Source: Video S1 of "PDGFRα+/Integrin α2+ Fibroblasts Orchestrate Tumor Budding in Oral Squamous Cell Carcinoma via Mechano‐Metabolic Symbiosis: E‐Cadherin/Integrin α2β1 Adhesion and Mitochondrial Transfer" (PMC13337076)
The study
The authors build a 3D organoid model in which human OSCC cells are seeded into moulded microcavities (200 × 50 × 150 µm) in a collagen I and Matrigel gel, where they form compact nests, with CAFs embedded in the surrounding gel. They use it to study tumor budding, the detachment of single tumor cells or small clusters from a nest, and what fibroblasts do in it.

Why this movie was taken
It is part of the basic description of the model, with no inhibitor mentioned. Single-panel transmitted-light view, no fluorescent marker; a nest lies near the centre with CAFs in the gel around it. The white arrow was added by the authors; its target is not explained. The OSCC line is not stated for this movie. Methods give imaging from 24 h of co-culture, every 2 h for 72 h; no clock is printed, and whether the whole period is shown is unsure. Scale bar 100 µm.

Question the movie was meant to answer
How do the fibroblasts and the tumor cells of the nest behave relative to each other over time, and does the nest outline change?

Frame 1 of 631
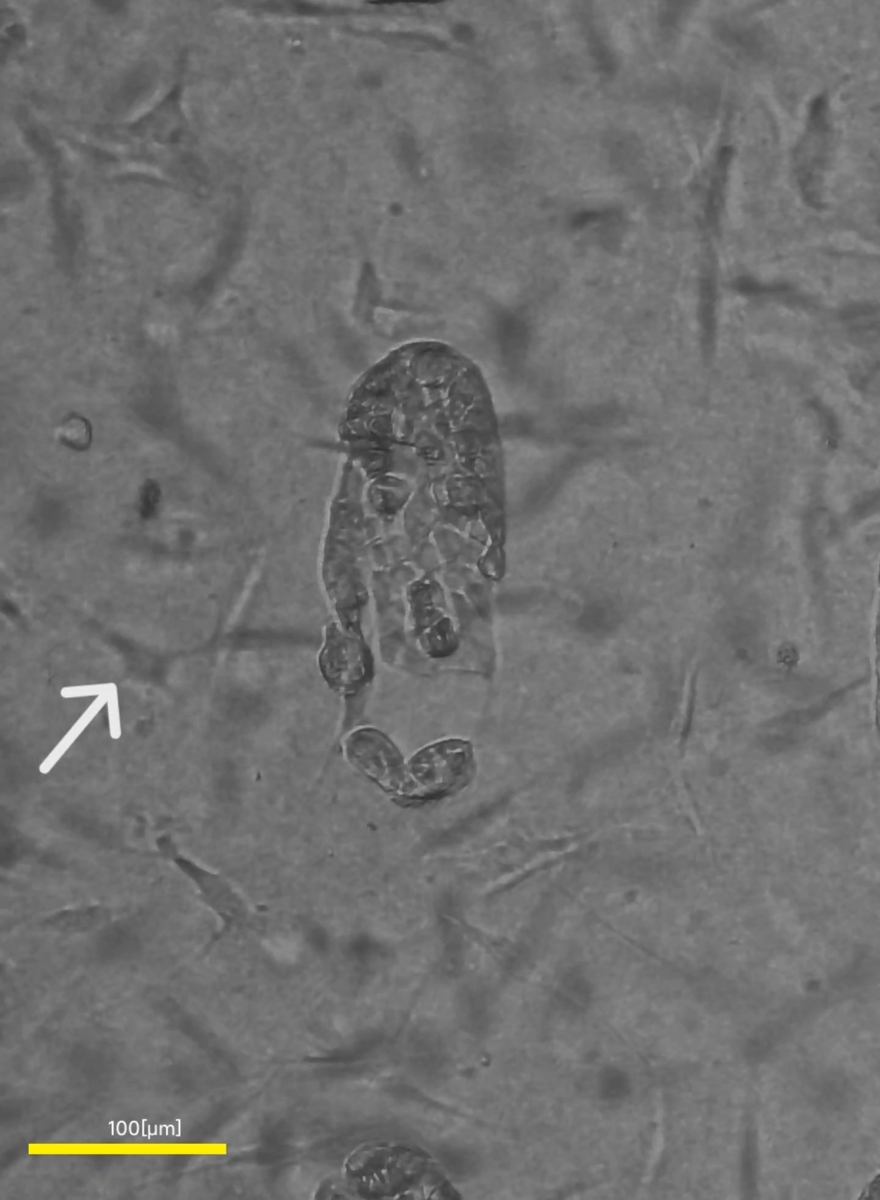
Two cell populations share one gel here: oral carcinoma cells confined to a moulded cavity, and CAFs embedded in the surrounding collagen I and Matrigel. Carcinoma cells normally hold together through cadherin junctions, while fibroblasts pull on collagen through integrins and actomyosin, and can remodel it or open tracks through it. In other carcinoma models, CAFs also grip tumor cells directly and lead them outward. The movie asks whether such encounters change the nest's outline or release cells as buds.

The nest is still only partly compacted. Its cells are tightly packed under a smooth, rounded margin at one end, but looser toward the other, where a cell-poor gap separates them from two rounded cells at the cavity's tip. A strand of cells lines one flank and ends in a bulging cell with a thin tail toward that pair. These separated cells probably reflect uneven filling of the cavity, so I would not call them buds. The CAFs are already spread, spindle-shaped or branched, so they have adhered to the matrix. The one beside the arrow, probably its target, extends a long process toward the bulging flank cell; because it lies partly out of focus, contact remains unproven, and no outward invasion is evident yet.

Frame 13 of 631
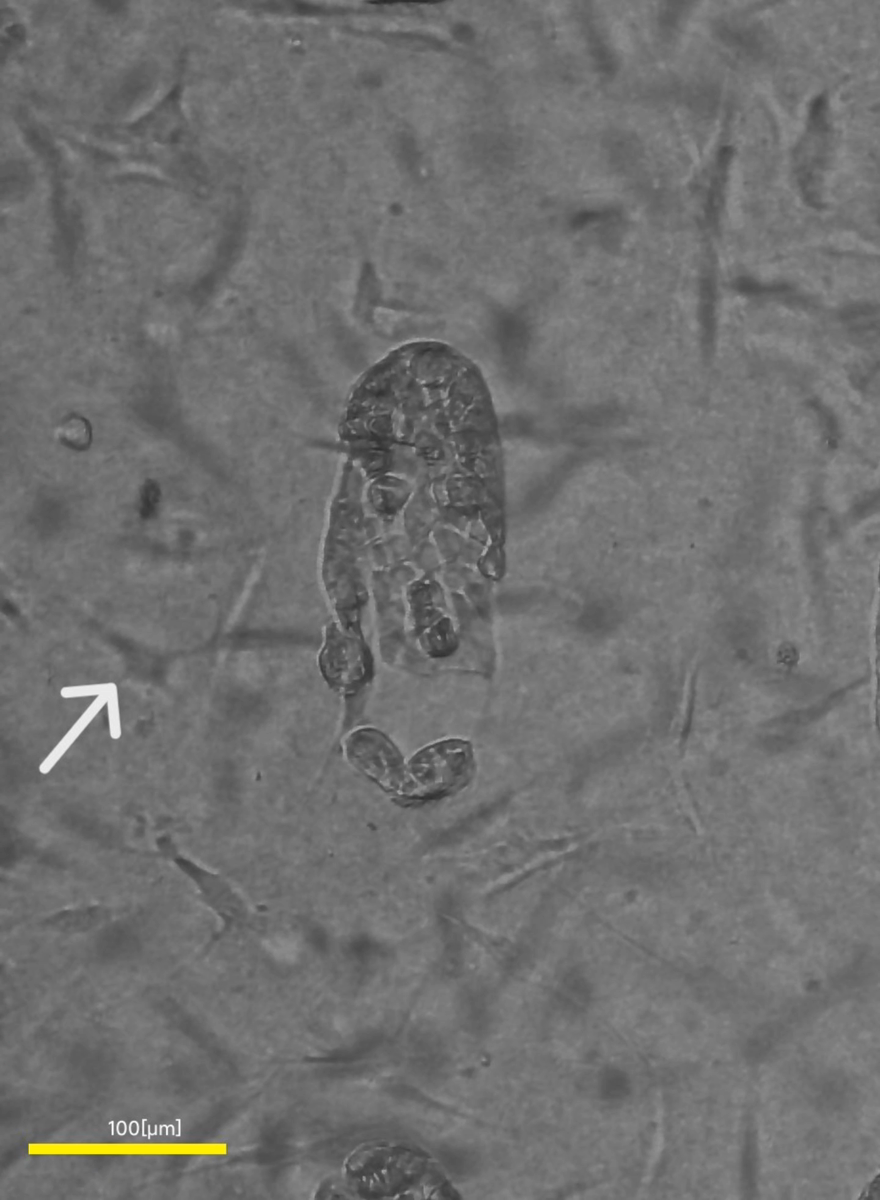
Neither the carcinoma cells nor the CAFs have visibly moved. The nest keeps the same rounded margin, the cell-poor gap and the separate pair at the cavity tip, and the CAF beside the arrow holds its long process toward the bulging flank cell without advancing or retracting.

This stillness probably says little about the cells themselves. Imaging every 2 h for 72 h would give only about 37 time points, so a 631-frame movie probably repeats each image for many frames, and this whole interval may be a single moment. Fibroblasts spread in collagen normally extend and withdraw processes within a couple of hours, so even unchanged fine tips fit a held image better than truly quiet cells. Whether the CAF process touches the flank cell, or pulls on it, therefore remains open.

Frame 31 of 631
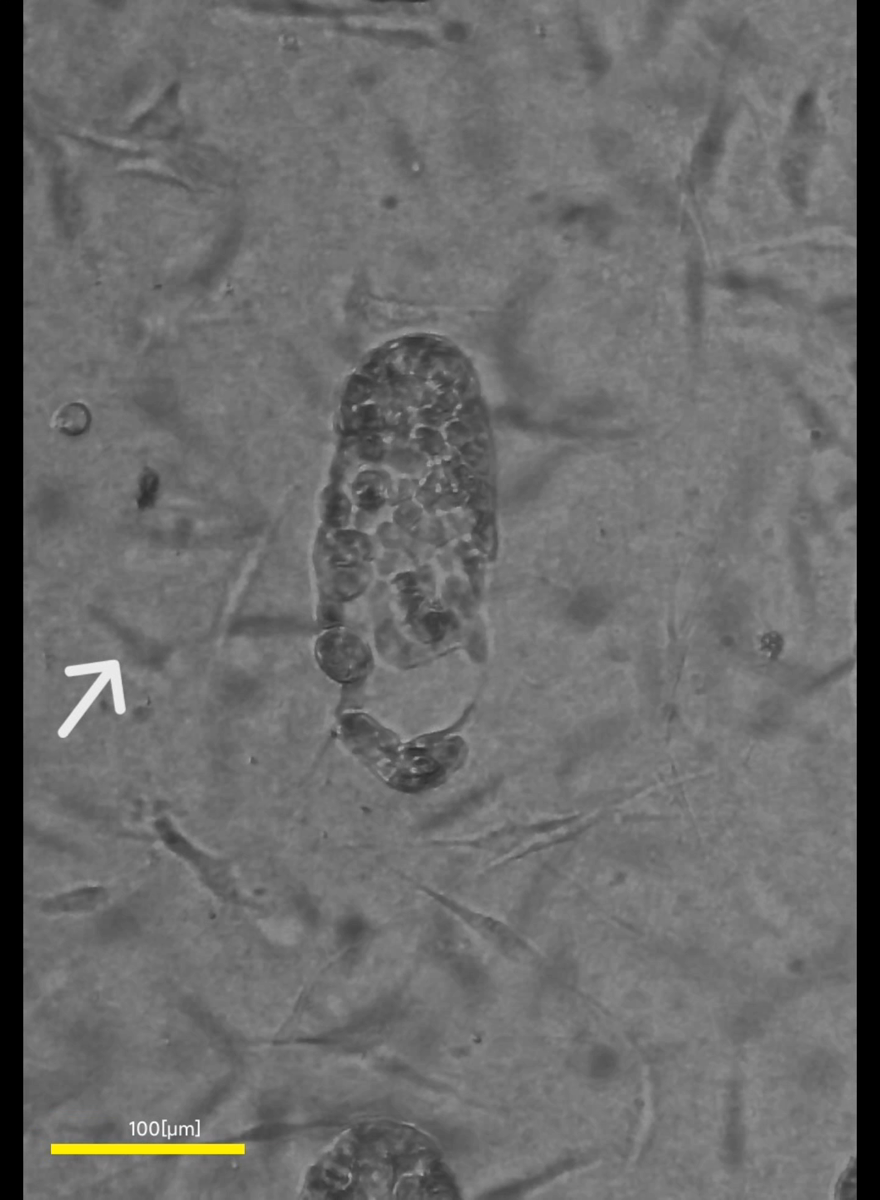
The carcinoma cells are reorganising inside the cavity while its outline stays essentially the same length and width. The looser half of the nest now looks filled with rounded, tightly apposed cells, probably through cadherin-based packing and spreading, with division possible, although a small focus shift could also make cell borders clearer. The pair at the cavity tip has closed its V-shaped cleft into a crescent against the gel, and one end has sent a thin process along the wall toward a cell at the nest's near corner. These cells are probably spreading on matrix and lining the gap, which remains open; this looks like rejoining rather than budding.

The CAFs are active too: one beyond the cavity tip now shows a longer, thinner process, and a spindle-shaped CAF has come into view nearby. The process reaching toward the rounded flank cell persists, but the cell is not displaced outward, so pulling is unproven. Changes appearing together after a still stretch support the held-image idea.

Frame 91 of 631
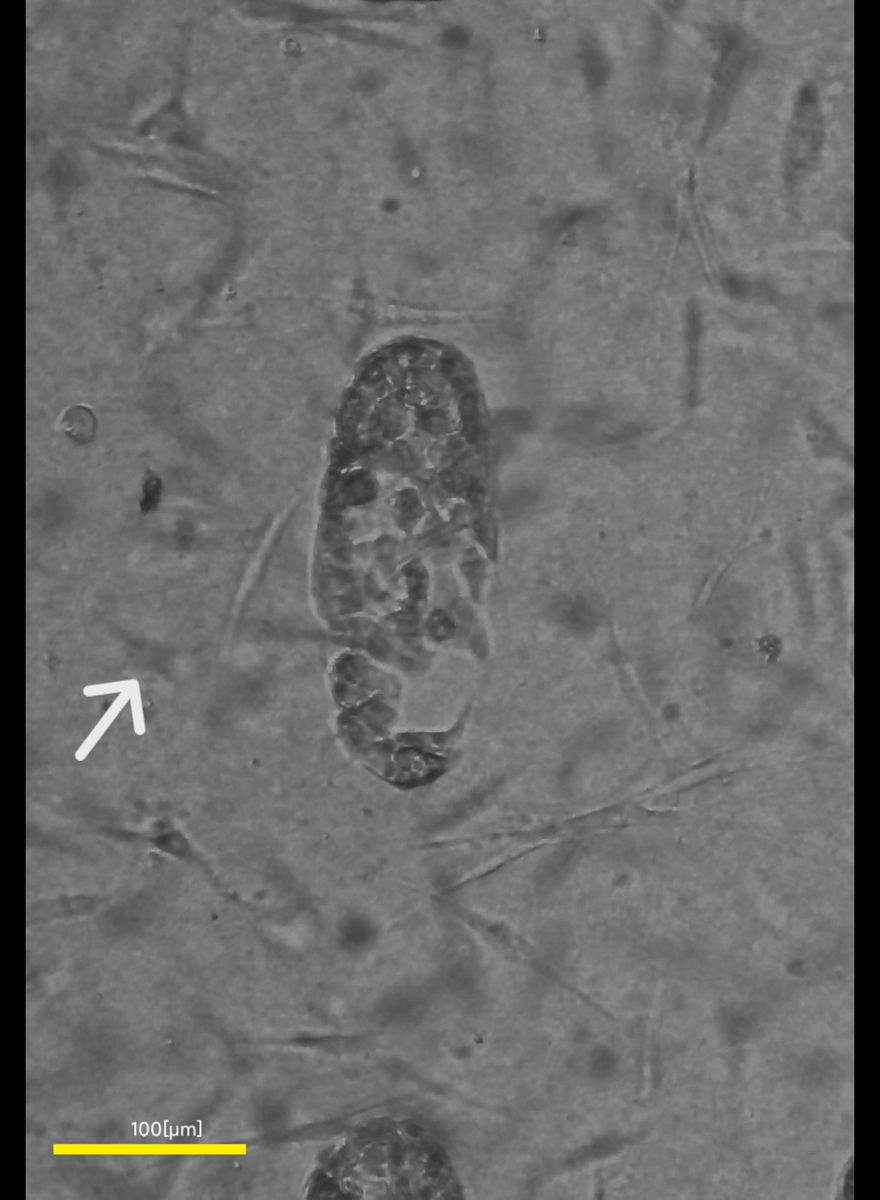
The carcinoma cells are closing the gap in their nest by joining up along its flank. The formerly round flank cell first elongates along the cavity wall to meet the tip pair, then by the later step a compact, lobed group of cells stands there, continuous with the pair. The remaining gap is narrower, and flank borders blur as cells flatten against each other. Spreading on matrix and new cadherin contacts would probably produce this; division or cells arriving from another plane could add to it. Nothing has left the nest.

A notch now separates this group from the main nest, just where a blurred CAF process meets the margin. The process may be wedging in or gripping there, but could equally pass above or below. In the first jump the cell beside the arrow loses the fine strand that had linked it to this process, so it has either let go or was never the same cell. A slender CAF alongside has curved closer to the flank, and CAFs beyond the tip have re-extended long processes.

Changes come in jumps exactly 30 frames apart, which would make 21 images in the whole movie rather than 37.

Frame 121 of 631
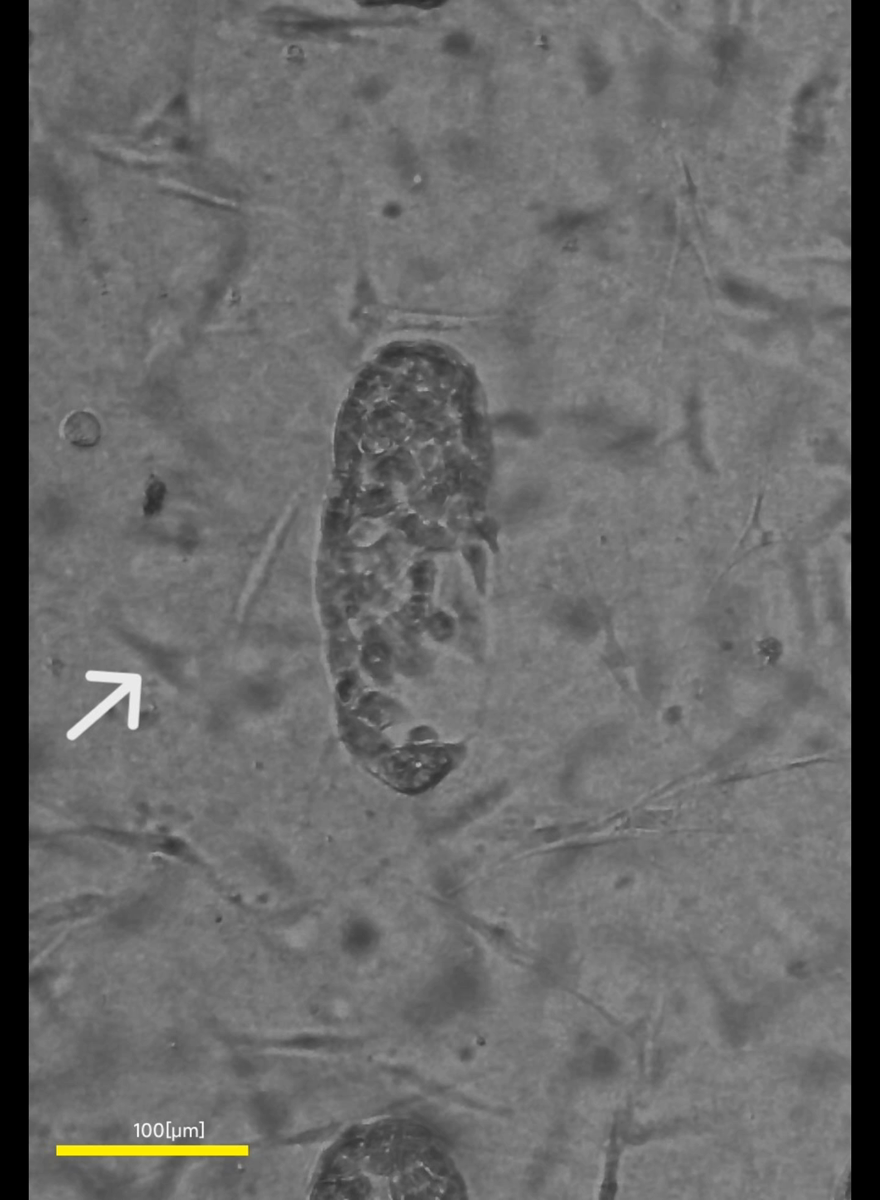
The carcinoma cells have sealed the notch, so their flank now runs as one smooth margin from the main nest to the tip. Rounded cells line up where the cleft was, probably knitted together by cadherin contacts and a shared contractile edge. The rounded end also looks more finely packed, though focus could contribute. On the opposite flank the gap stays open: the tip cells have lost their thin process along that wall, and tapered cells now edge the nest. One dark point projects slightly past the margin there; it could be a carcinoma cell protrusion or an overlying CAF, and nothing has detached.

The blurred CAF process that met the notch has faded, by withdrawal or a move out of focus, while the short spindle-shaped cell beside the arrow, no longer linked to it, remains. My wedging idea is weaker now, since any split was temporary. The slender flank CAF has shortened and straightened without entering the nest, and another CAF across the gel has become branched, consistent with probing the matrix.

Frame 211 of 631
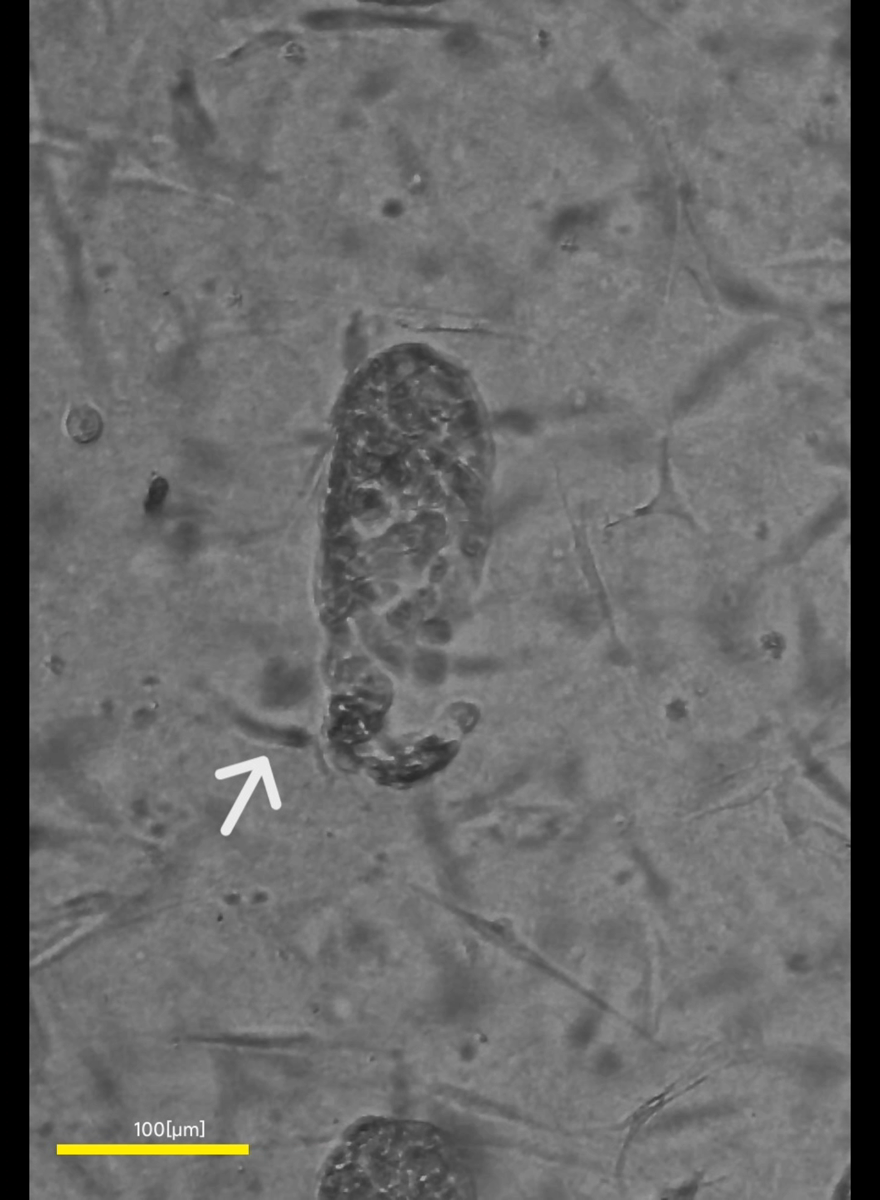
The CAF marked by the arrow is migrating to the nest; the arrow now follows it, which settles its target. This cell first bends, then straightens into a spindle with a dense leading end, its front advancing roughly 65 to 70 µm in two jumps to the edge of the tip group. In the third jump the front holds there, so the cell has stopped on arrival. Integrin traction on collagen probably drives the approach, perhaps guided by tumor-derived signals or matrix tension. Firm adhesion to the carcinoma cells is unproven, although a small process now projects from the margin there.

The carcinoma cells of the tip group have compacted into a dense lobe and curled up the opposite wall as a hook ending in a rounded cell. Meanwhile their link to the main nest has thinned to a pale neck, so the flank seal I described was not lasting. This narrowing began before the marked CAF arrived, so that cell's contact did not start it, though a blurred neighbouring cell also lies near the neck. The slender flank CAF now lies close against the nest. No bud has detached.

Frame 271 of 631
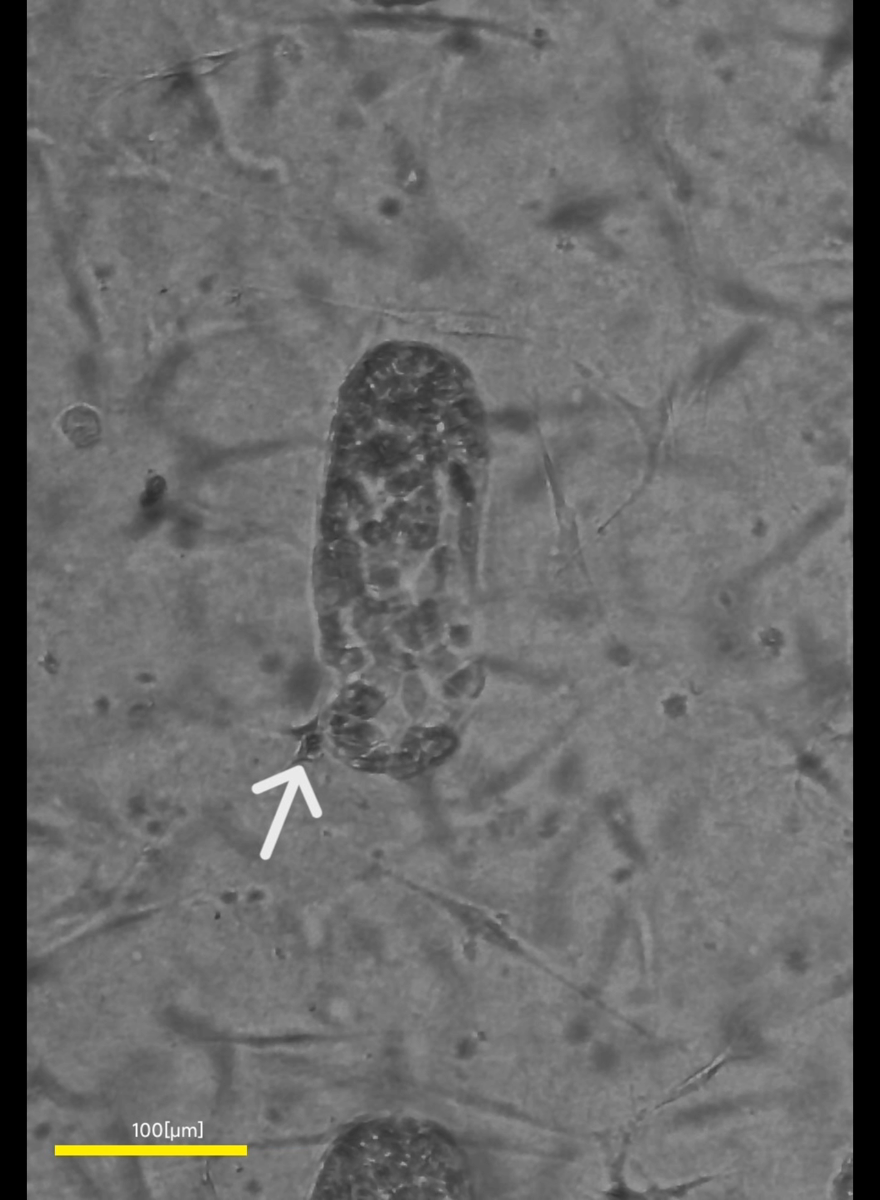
The marked CAF has stopped travelling and is changing shape at the nest margin. In one jump it draws its long body up into a compact cell with several short points, and in a second it shortens further and settles against the tip group. Fibroblasts often round up and re-branch like this when they exchange traction along one axis for local probing or adhesion. A pale line still separates it from the carcinoma cells, so a true junction is unproven, and they are not being drawn outward. The slender flank CAF can no longer be told apart from the nest margin; it may have flattened on the margin, slipped beneath the nest or left the focal plane.

The carcinoma cells meanwhile reconnect. The hook's rounded end meets cells of the main nest on the opposite flank, and pale, polygonal cells then occupy much of the enclosed gap, probably by spreading and forming new contacts, though focus may reveal some of them. The thinned neck was therefore not a step toward budding. A shallow indentation persists there, beside the CAF and its blurred neighbour. The nest outline is more continuous, and no bud has detached.

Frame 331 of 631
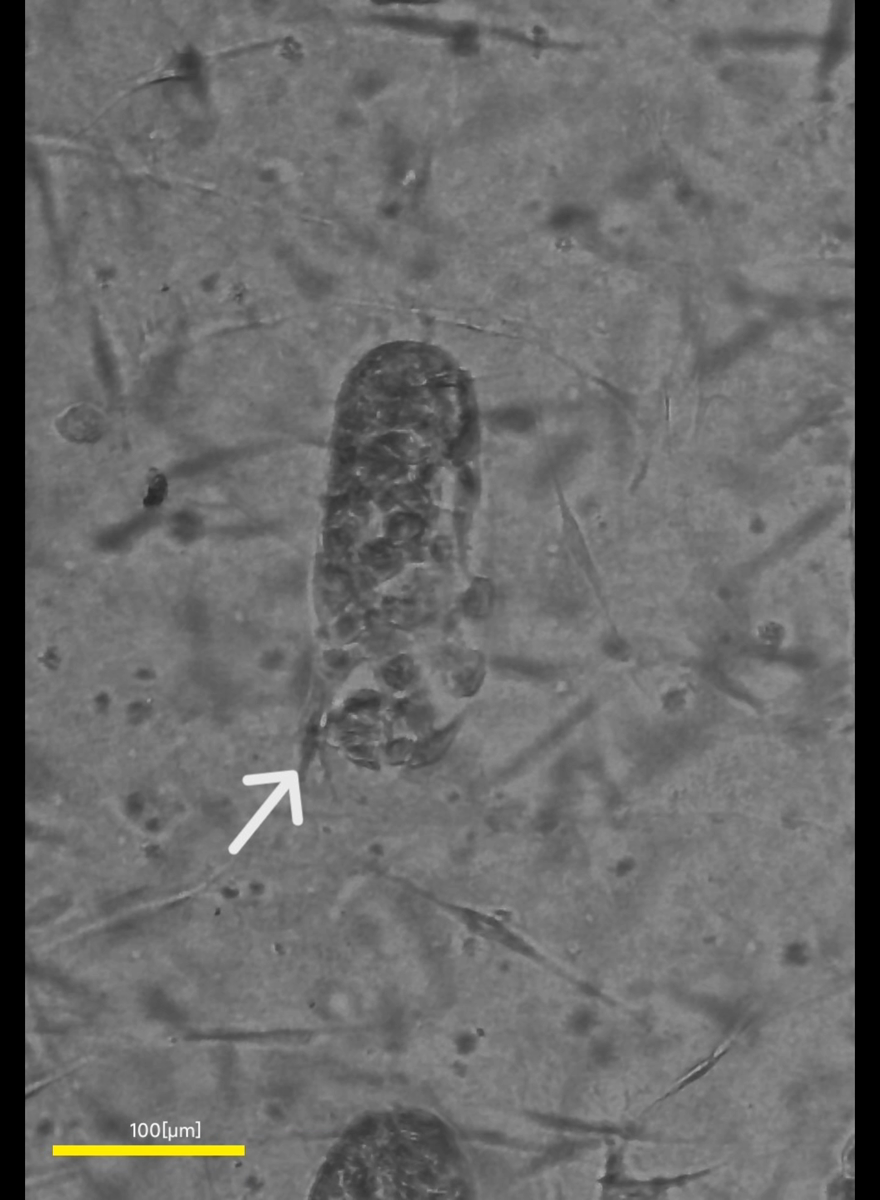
The marked CAF is spreading along the nest instead of resting as a compact cell. In the first jump it extends a process up the margin into the indentation, and in the second its body lengthens along the flank, ending in several thin tails. Fibroblasts often align this way along an edge that offers adhesion and tension, so it may be gripping matrix or carcinoma cells across the indentation. It has not visibly entered the nest.

The carcinoma cells meanwhile loosen behind the tip group, so the more continuous outline I described was temporary. A cleft first opens from the opposite flank, where rounded cells bulge outward. By the second jump a wider pale gap lies just inside the marked CAF, and the tip cells form a rounded cluster with a tapered point toward that flank. Cadherin contacts are probably being exchanged under contractile tension. CAF pulling could contribute on either side, because a second, blurred CAF process ends at one of the bulging cells on the far flank, where the cleft began; its depth is unresolved, so contact is unproven. A focus shift may exaggerate the gap. Cells still bridge it, so this is not yet a bud.

